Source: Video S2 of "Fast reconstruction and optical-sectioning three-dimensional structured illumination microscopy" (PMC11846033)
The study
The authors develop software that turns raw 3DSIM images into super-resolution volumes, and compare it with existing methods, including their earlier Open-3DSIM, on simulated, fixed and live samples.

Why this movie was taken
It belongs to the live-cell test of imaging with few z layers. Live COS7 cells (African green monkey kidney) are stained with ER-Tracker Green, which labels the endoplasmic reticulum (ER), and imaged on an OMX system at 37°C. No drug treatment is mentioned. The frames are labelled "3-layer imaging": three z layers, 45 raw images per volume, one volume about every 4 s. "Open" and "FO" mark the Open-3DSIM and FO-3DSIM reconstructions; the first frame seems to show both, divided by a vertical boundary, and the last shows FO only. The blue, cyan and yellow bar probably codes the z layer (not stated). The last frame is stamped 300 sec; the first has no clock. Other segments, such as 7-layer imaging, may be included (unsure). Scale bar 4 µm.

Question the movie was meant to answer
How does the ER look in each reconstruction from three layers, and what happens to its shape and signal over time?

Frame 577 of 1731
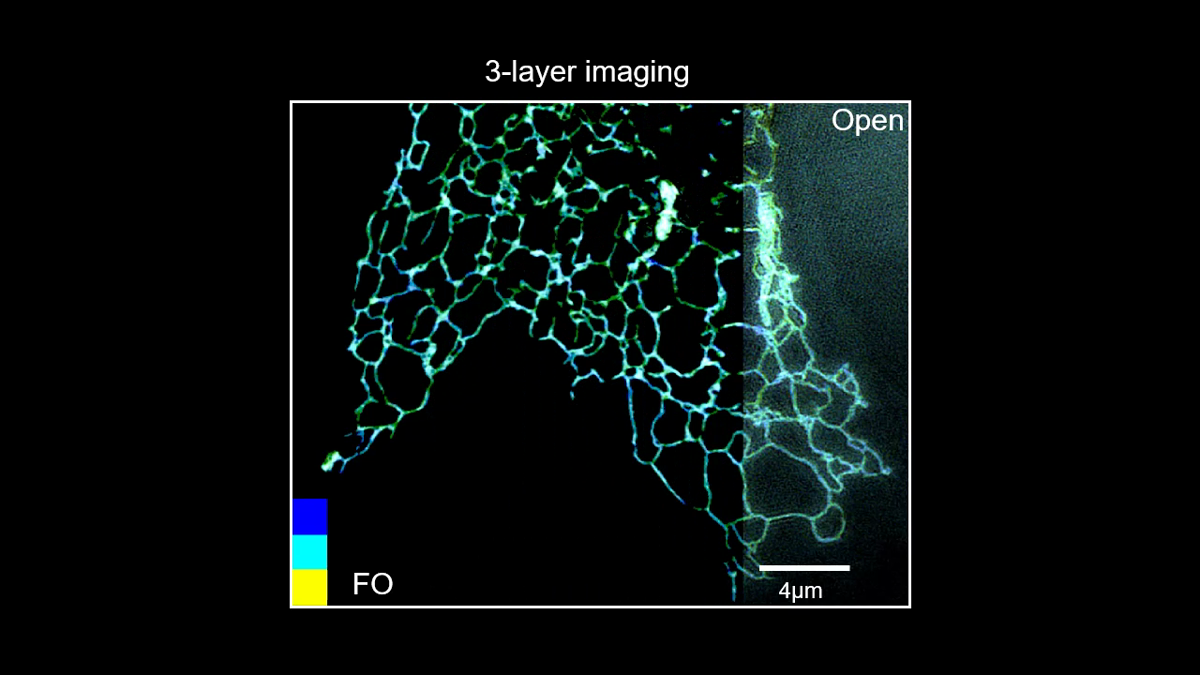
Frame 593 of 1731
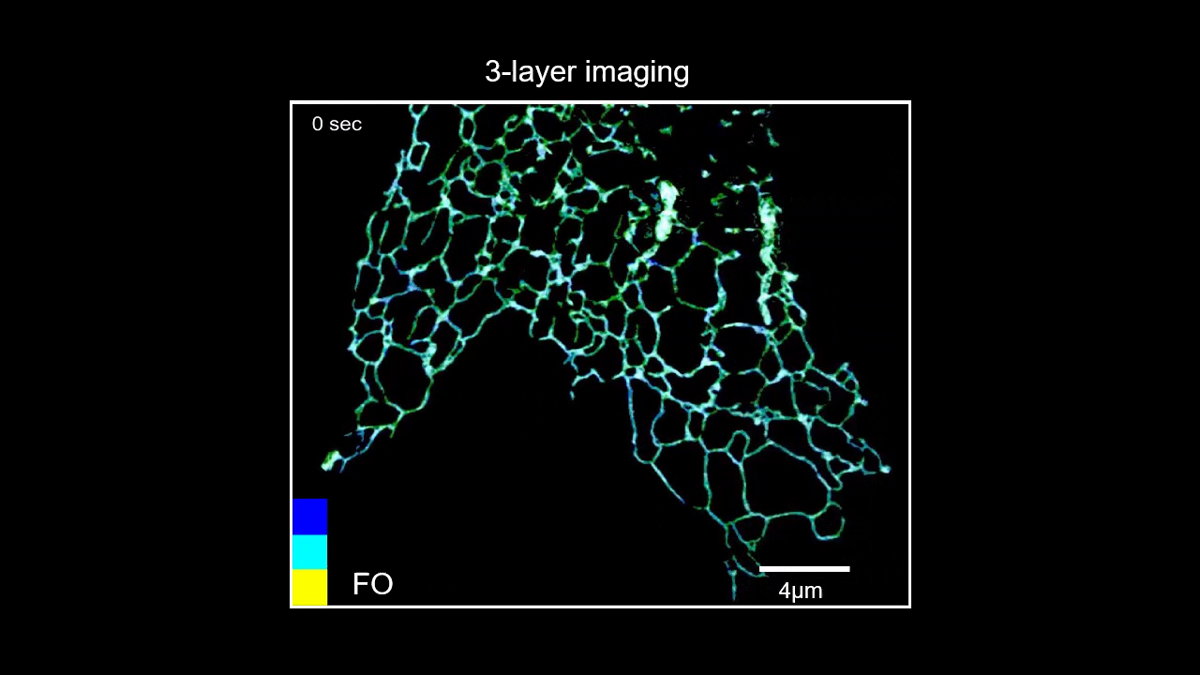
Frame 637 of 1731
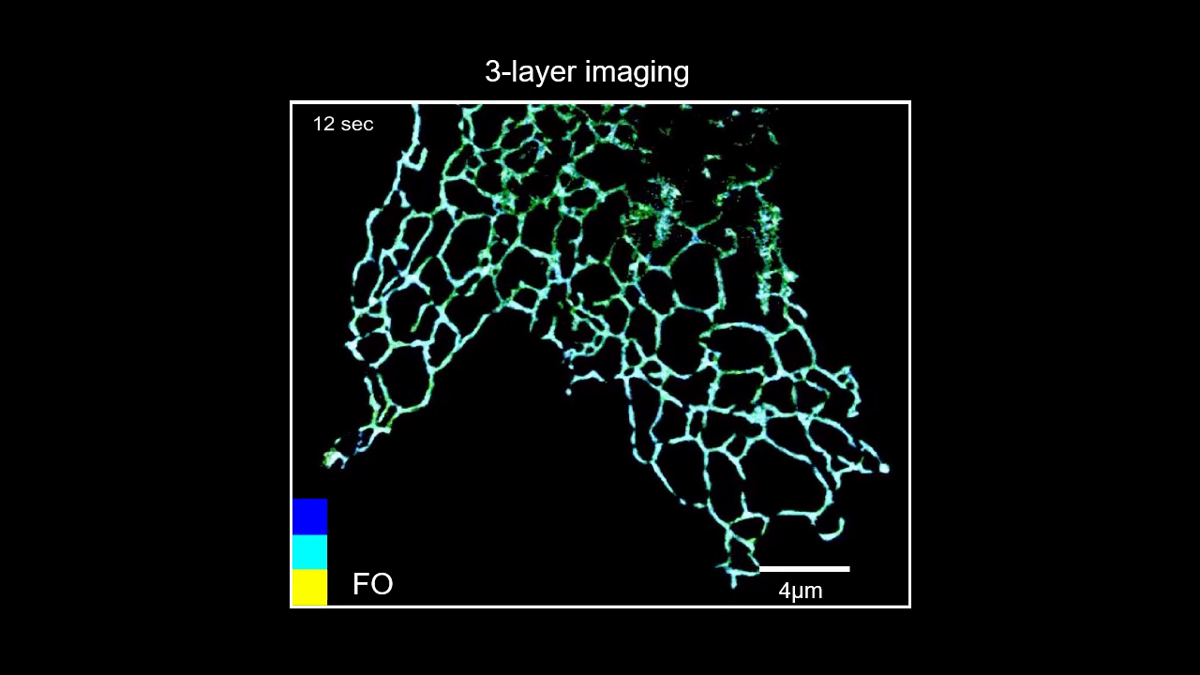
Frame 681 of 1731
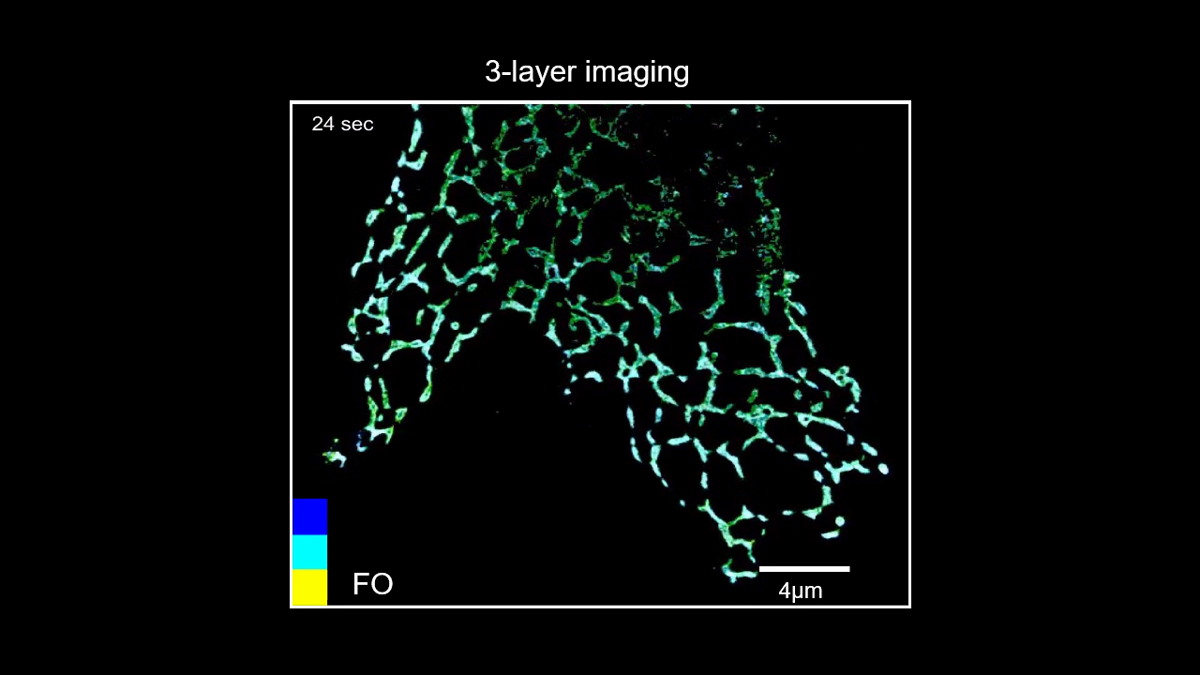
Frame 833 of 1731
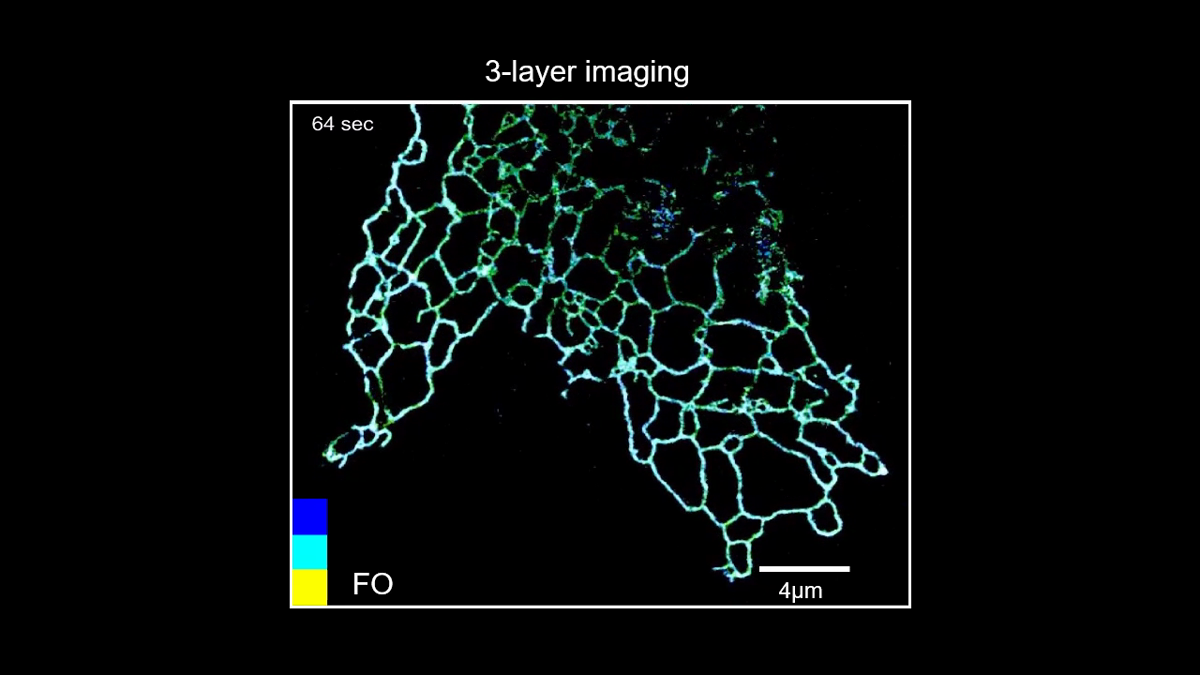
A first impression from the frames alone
Fringe ER breaks into thick beads and short rods, then reconnects along its old routes within about 40 s. Seen: fringe tubules are continuous at 8 s. Gaps appear at 12 s and dominate at 20-28 s, then rejoin from about 36-40 s. By 52-64 s the same polygons are back with thin tubules. Earlier notes measured a larger loss of length than of area, with widening of the surviving pieces. The interior instead dimmed without widening. Knowledge: osmotic or calcium stress can fragment or swell ER reversibly, and pearling moves membrane and lumen into beads while keeping narrow necks. Inference: the recording may have caught a brief pearling response at the start of illumination, followed by adaptation under continued illumination. A reconstruction error, such as a changed modulation estimate, motion within the 45 raw images or brief defocus, could mimic part of it. The widening and the return to thin tubules are the main arguments against plain signal loss.

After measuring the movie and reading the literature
Cell's membrane network breaks up, then heals
In the one live cell filmed, about 12 seconds after imaging starts, the thin membrane tubes of the endoplasmic reticulum appear to break, mostly between branch points, into thick rods and round beads, and by about 50-60 seconds nearly the same outer network is back while imaging continues; the cause is untested.

The decisive tests could not be run: there are no raw widefield or Open-3DSIM images for 12-48 s, no dark control and no second cell. What follows concerns one cell and one episode.

In the first minute of 3-layer imaging the ER net of this COS7 cell seems to fall apart and heal. Right-fringe tubule length drops from 1040 px at 8 s to 627 px at 28 s and is 1022 px at 52 s. Pieces rise from 7 to 25 and end at 1 by 64 s. Surviving pieces widen from 4.4 to 5.5 px, then thin again. The left fringe does the same. The interior is not spared: it loses 37% of its length, breaks into 65 pieces, narrows, and recovers only partly (38 pieces at 64 s).

The fringe change looks like beading. Gaps open along tubules and rarely at junctions (14.7% against 1.2% lost at 24 s). One tubule arm can be followed as its end swells, rounds into a bead about 0.45 um wide, holds that size from 20 to 40 s, and unrolls into a ring. Rejoined tubules return near, not exactly on, their old lines.

Plain dimming fails, because thresholding narrows fringe pieces, and tubules return when the dye is no brighter. Defocus with clipping is the serious rival. A 2.5 px blur matches bulk length, area and width, and a colour shift at 24-28 s fits a small focus change. It needs a cut near 0.83 of tubule brightness, places gaps poorly (AUC at most 0.71) and does not explain the bead; the published frame 10 panel shows dark gaps above visible noise. Reconstruction error is not excluded: gap frequency varies with direction from 8 to 31%.

A light trigger is inference from timing alone. Beading follows the steep fall of the paper's intensity curve and recovery begins near its plateau. One printed 7-layer series shows beads without shown recovery. Scission or thin necks: cannot tell.

The paper prints this event in Fig. 6E and calls it fragmentation and reorganization, while concluding that the cell is not excessively affected. I found no measurement of it there. The nearest known result is reversible ER fission in neurons after NMDA receptor stimulation, with recovery from about 20 min; reticulon can cut COS-7 tubules. What is left as new is the fast, junction-sparing course in one cell: a probable new case of a known kind.

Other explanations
1. Brief defocus plus background clipping (about 20%). For: blurring the 4 s image by 2.5 px (about 110 nm) and thresholding nearly gives the observed length, area and width (1199, 7163, 5.46 against 1195, 7124, 5.41). Colour (z layer) dips greener at 24-28 s and returns (fringe B/G 0.94, 0.89, 0.96; interior 0.80, 0.73, 0.83). Against: the cut must sit near 0.83 of median tubule brightness, so gaps should be only slightly dim, yet Fig. 6E frame 10 shows them dark by eye; 29 pieces rather than 41; gap positions poorly predicted (mid-tubule AUC 0.59-0.71); the arm-to-bead change.
2. Reconstruction error from bleaching or motion within a volume, or wrong modulation (about 12%). For: gap fraction is 8% to 31% across 30-degree direction bins (few independent tubules). Against: bleaching is fastest at 0-8 s, when tubules are continuous; no three clean bands. Not excluded without raw data.
3. Signal loss or threshold change alone (about 3%). For: interior narrows and dims. Against: matched thresholding of 8 s narrows fringe pieces to 3.10 px, whereas they widened.
4. A real change not caused by light (spontaneous, osmotic, calcium, dye effect): included in the 65%, not excluded.
5. Whole-field movement: excluded by shifts of 0.2 px or less; local motion within the 45 raw images is not.

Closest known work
Nearest: PMC2668765 (Kucharz 2009, opened). Glutamate/NMDA or ionomycin quickly fragments neuronal ER; fusion can follow (earliest about 20 min after MK-801 in cultured neurons, normal by 24 h). It cites calcium-induced fission in non-neuronal cells and could not rule out beads on thin tubes. Same: reversible break-up into vesicles. Differs: neurons, drug-triggered, slower recovery, tested by FRAP.
PMC11846033 (source, opened in passages): same event visible in Fig. 6E and named; treated as ER motion.
PMC6876568 (opened): reticulon overexpression in COS-7 gives tubule scission, retraction and punctae. Same cell line and mid-tubule breaks; differs in cause.
PMC6628656 (opened): blocking atlastin fragments ER in permeabilised cells.
PMC11935122 (opened): long ER STED at low light; passages read mention phototoxicity only in general.
PMC13627768 (abstract only): mitochondrial pearling, an analogous shape change.
Left as new: only the quantified course in one cell: synchronous, junction-sparing, with fringe recovery in about 40 s during continued imaging.

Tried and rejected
First fringe masks included white border, colour key or labels; headline numbers were remeasured clean. In a check the defocus model predicted gap positions with AUC about 0.8; clean masks gave 0.59-0.71. Brightness is unusable: displayed fringe signal rises from 44.8 to 70.0 from 0 to 8 s while the paper's curve falls steeply, so the display appears rescaled per volume. Edge sharpness did not change, but clipping makes it uninformative. The direction test did not clear the reconstruction: one bin reached 31%. 'Interior only dims' was rejected: it breaks up too. The last literature search was refused, so absence from print is not established.

